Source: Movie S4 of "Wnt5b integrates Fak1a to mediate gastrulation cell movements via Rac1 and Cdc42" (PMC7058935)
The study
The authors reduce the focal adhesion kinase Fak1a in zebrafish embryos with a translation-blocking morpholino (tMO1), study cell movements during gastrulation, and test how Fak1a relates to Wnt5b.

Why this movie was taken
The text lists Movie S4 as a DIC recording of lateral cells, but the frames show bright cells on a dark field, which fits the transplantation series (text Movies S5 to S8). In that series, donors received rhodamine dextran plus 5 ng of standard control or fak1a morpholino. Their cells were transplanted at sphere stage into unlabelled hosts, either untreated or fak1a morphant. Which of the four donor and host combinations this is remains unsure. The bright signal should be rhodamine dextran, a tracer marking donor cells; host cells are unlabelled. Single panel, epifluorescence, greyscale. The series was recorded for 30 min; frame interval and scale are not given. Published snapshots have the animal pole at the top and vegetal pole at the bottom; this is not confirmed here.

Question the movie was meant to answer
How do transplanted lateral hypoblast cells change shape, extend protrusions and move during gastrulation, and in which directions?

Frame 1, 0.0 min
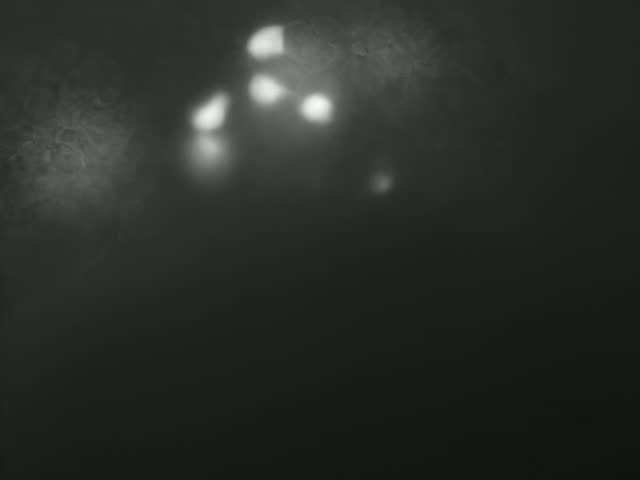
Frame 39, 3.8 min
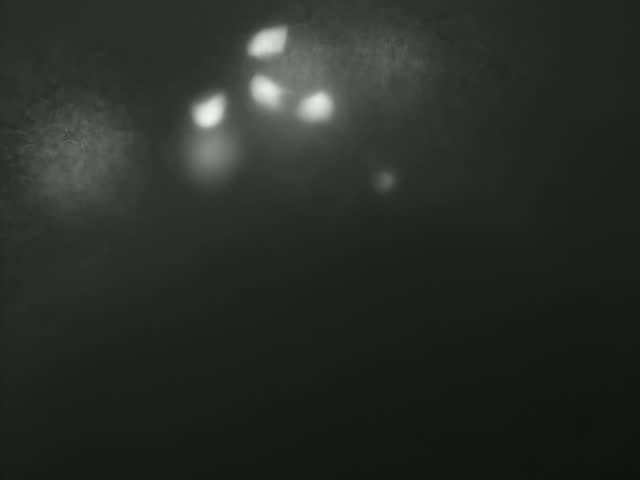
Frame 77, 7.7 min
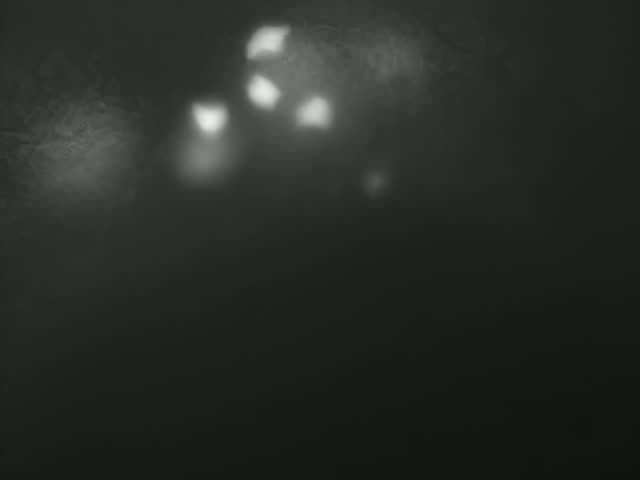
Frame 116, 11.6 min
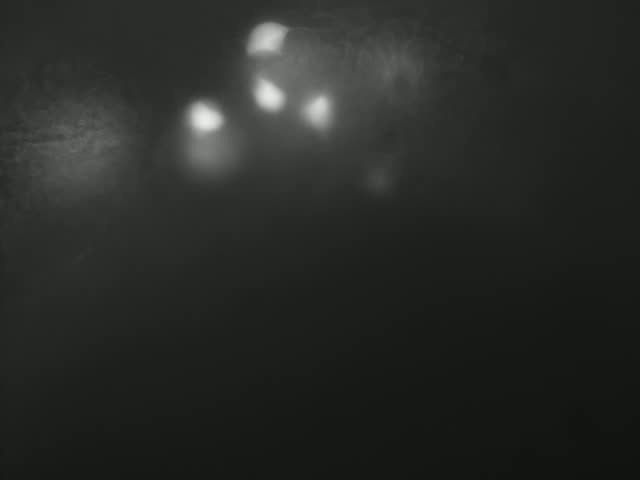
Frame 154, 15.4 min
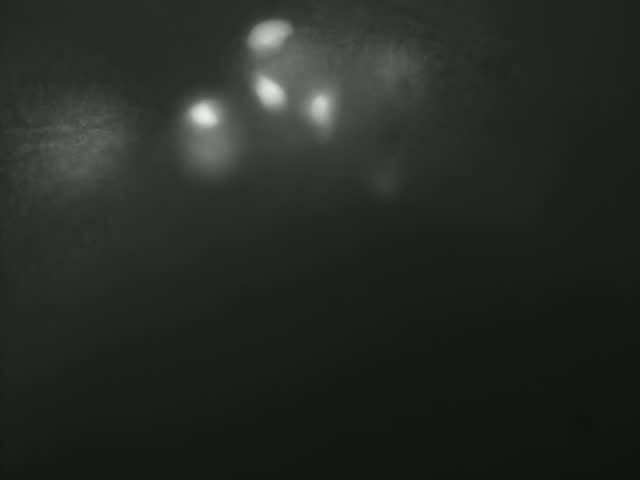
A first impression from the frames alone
The common shift and the apparent separation of donors may largely be a slow rotation or roll of the embryo. Comparing the first and last panels by eye, net displacement is graded by position rather than cell-specific. The broad glow on the large donor's side shifts most toward the side the sharp donors also moved to. The sharp donors shift less, the tailed donor hardly shifts on that axis, and the distant donor at the opposite side shifts the other way. Donors farthest along that axis also show more sideways shift than the broad glow. This looks like a rigid rotation of several degrees (rough estimate), with the distant donor somewhat beyond the fit and the large donor's late jump clearly outside it. My summary offered layer shear for the separation. Rotation would explain it more simply and would leave very little active travel for most donors, which matters for any Fak1a motility reading. A tissue vortex or convergence flow would give a similar gradient.

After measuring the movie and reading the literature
Embryo rotation does not explain donor cell separation
Transplanted cells in this zebrafish movie shift slightly as a group and then separate, but the two textured background regions turn by less than about one degree relative to each other, so turning of the whole embryo in the image plane does not explain the separation.

The movie is the recording behind Figure 6b: control-morpholino donors in a fak1a morphant host. The first reader asked whether the donors' shared shift and separation are the embryo turning.

Three needed tests cannot be run here: roll out of the image plane, host motion in the donors' own layer, and a fixed landmark. The conclusion is therefore limited to whole-embryo turning in the image plane, in this one movie.

Part of the description holds. Six of six donors move right; three of four sharp donors rise 8-12 px; the tailed one does not; the distant donor falls 29 px; the large one jumps late. The claim that the broad glow moves most does not hold for its texture, which rises about 4 px. Its smooth outline was not tracked.

The donors alone leave the question open. Six donors give 6.3 deg (p=0.15), with residuals above 6 px in 6 of 6, and the sign flips without the distant donor. In favour of rotation, the four near donors fit 5.8 deg (p=0.08), and five donors without the large one fit 10.2 deg (p=0.008), still leaving 9 px rms.

The background decides it. The line joining the two textured regions turns 0.83 deg; artificial +6 and -6 deg read as +7.0 and -5.8. The near-donor rotation predicts a 26 px rise on the left (observed 4), a 7 px fall on the right (observed a 1 px rise) and a 4 px fall of the distant donor (observed 29): 0 of 3 fit. The right texture turns locally by about -5.5 deg, opposite to the donors.

What is seen is a small common shift plus non-rigid motion; the refocus adds about 2 px. The cause is inferred: local flow with cell-specific movement is likeliest. A vortex confined to the donor layer, or roll, remains possible, since some donors blur and then sharpen at the refocus.

In 3 of 3 other transplantation movies, rotation adds only 0.01-0.02 to a translation explaining 0.88-0.93 of the motion. Raw displacement is larger in the two untreated hosts, as in Figure 6f; relative displacement shows no consistent host difference, although its largest value is in an untreated host. With one embryo per condition, that is only a lead. The nearest paper (PMC3073981) reports the same host effect for Ptenb, and regional curl in gastrulation is known (PMC8481280). What is left as new is a technical exclusion.

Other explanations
1. Whole-embryo in-plane rotation of several degrees. For: A-D fit 5.8 deg (p=0.08, n=4); five donors without E 10.2 deg (p=0.008). Against: background misses the prediction by about 22 px on the left and moves the opposite vertical way on the right. About 5%.

2. Rotation or vortex confined to the donor layer. For: same two fits. Against: F exceeds the A-D prediction by 25 px and E lies outside; a layer at another depth was not measured. About 20%, untested.

3. Out-of-plane roll. For: before the refocus E and F broaden (E 15 to about 22 px, F 8 to 15 px) and C softens while A, B and D stay about as sharp; E, F and C sharpen at the refocus while D blurs. Against: axial drift or sinking cells fit equally. About 15% as a contributor; single-plane widefield cannot decide.

4. Local tissue flow or shear with cell-specific motion: about 60% as the main cause. For: the two textures move differently (left-right length +3.1%) and the right one turns locally the other way. Against: too few points to map a flow.

5. Cell-specific motion of E (about 70%) and F (uncertain, blurred and faint). For: E moves about 28 px right and F 25 px down after frame 207. Against: E passes through a two-lobed shape in the frames, so its centroid is less certain.

6. Refocus or stage drift. The refocus gives about 2 px. Stage drift could add a common shift but not separation.

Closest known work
Nearest: PMC3073981 (opened), same transplantation design for Ptenb, lower Vsl in morphant hosts, interpreted as non-cell-autonomous. Differs: other gene; no rotation or common-motion analysis in the passages read.
PMC8481280 (opened): strain and curl maps of zebrafish gastrulation; regional rotation of tissue flow is known. Differs: whole embryo, no transplants or Fak1a.
PMC6023614 (opened): Pitx2c; host genotype controls spread of wild-type donors.
PMC6917746 (opened): pan-embryo tracking; internalised and outer cells move differently.
What is left as new: only a technical check that this movie's background does not turn. No biological novelty. Five searches returned no paper, by title and opening, on rotation in this dataset.

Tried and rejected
Long-lag texture correlation: decorrelates and gives jumps at the search edge; replaced by chained 5-10 frame steps, which mostly agree within 1-3 px. First centroid tracker: E slid onto D and F was lost before the refocus; replaced by Gaussian fits. Automatic tracking in other movies included weak false tracks; replaced by hand-seeded objects with overlays. S5 objects 0 and 7 end off centre. File S6 returns to its first image from frame 296, so only frames to 291 were used. Scale: a first estimate near 0.43 um/px was dropped because Figure 6 panels appear to be enlarged crops; 0.51 um/px is an inference, so results are given in pixels.

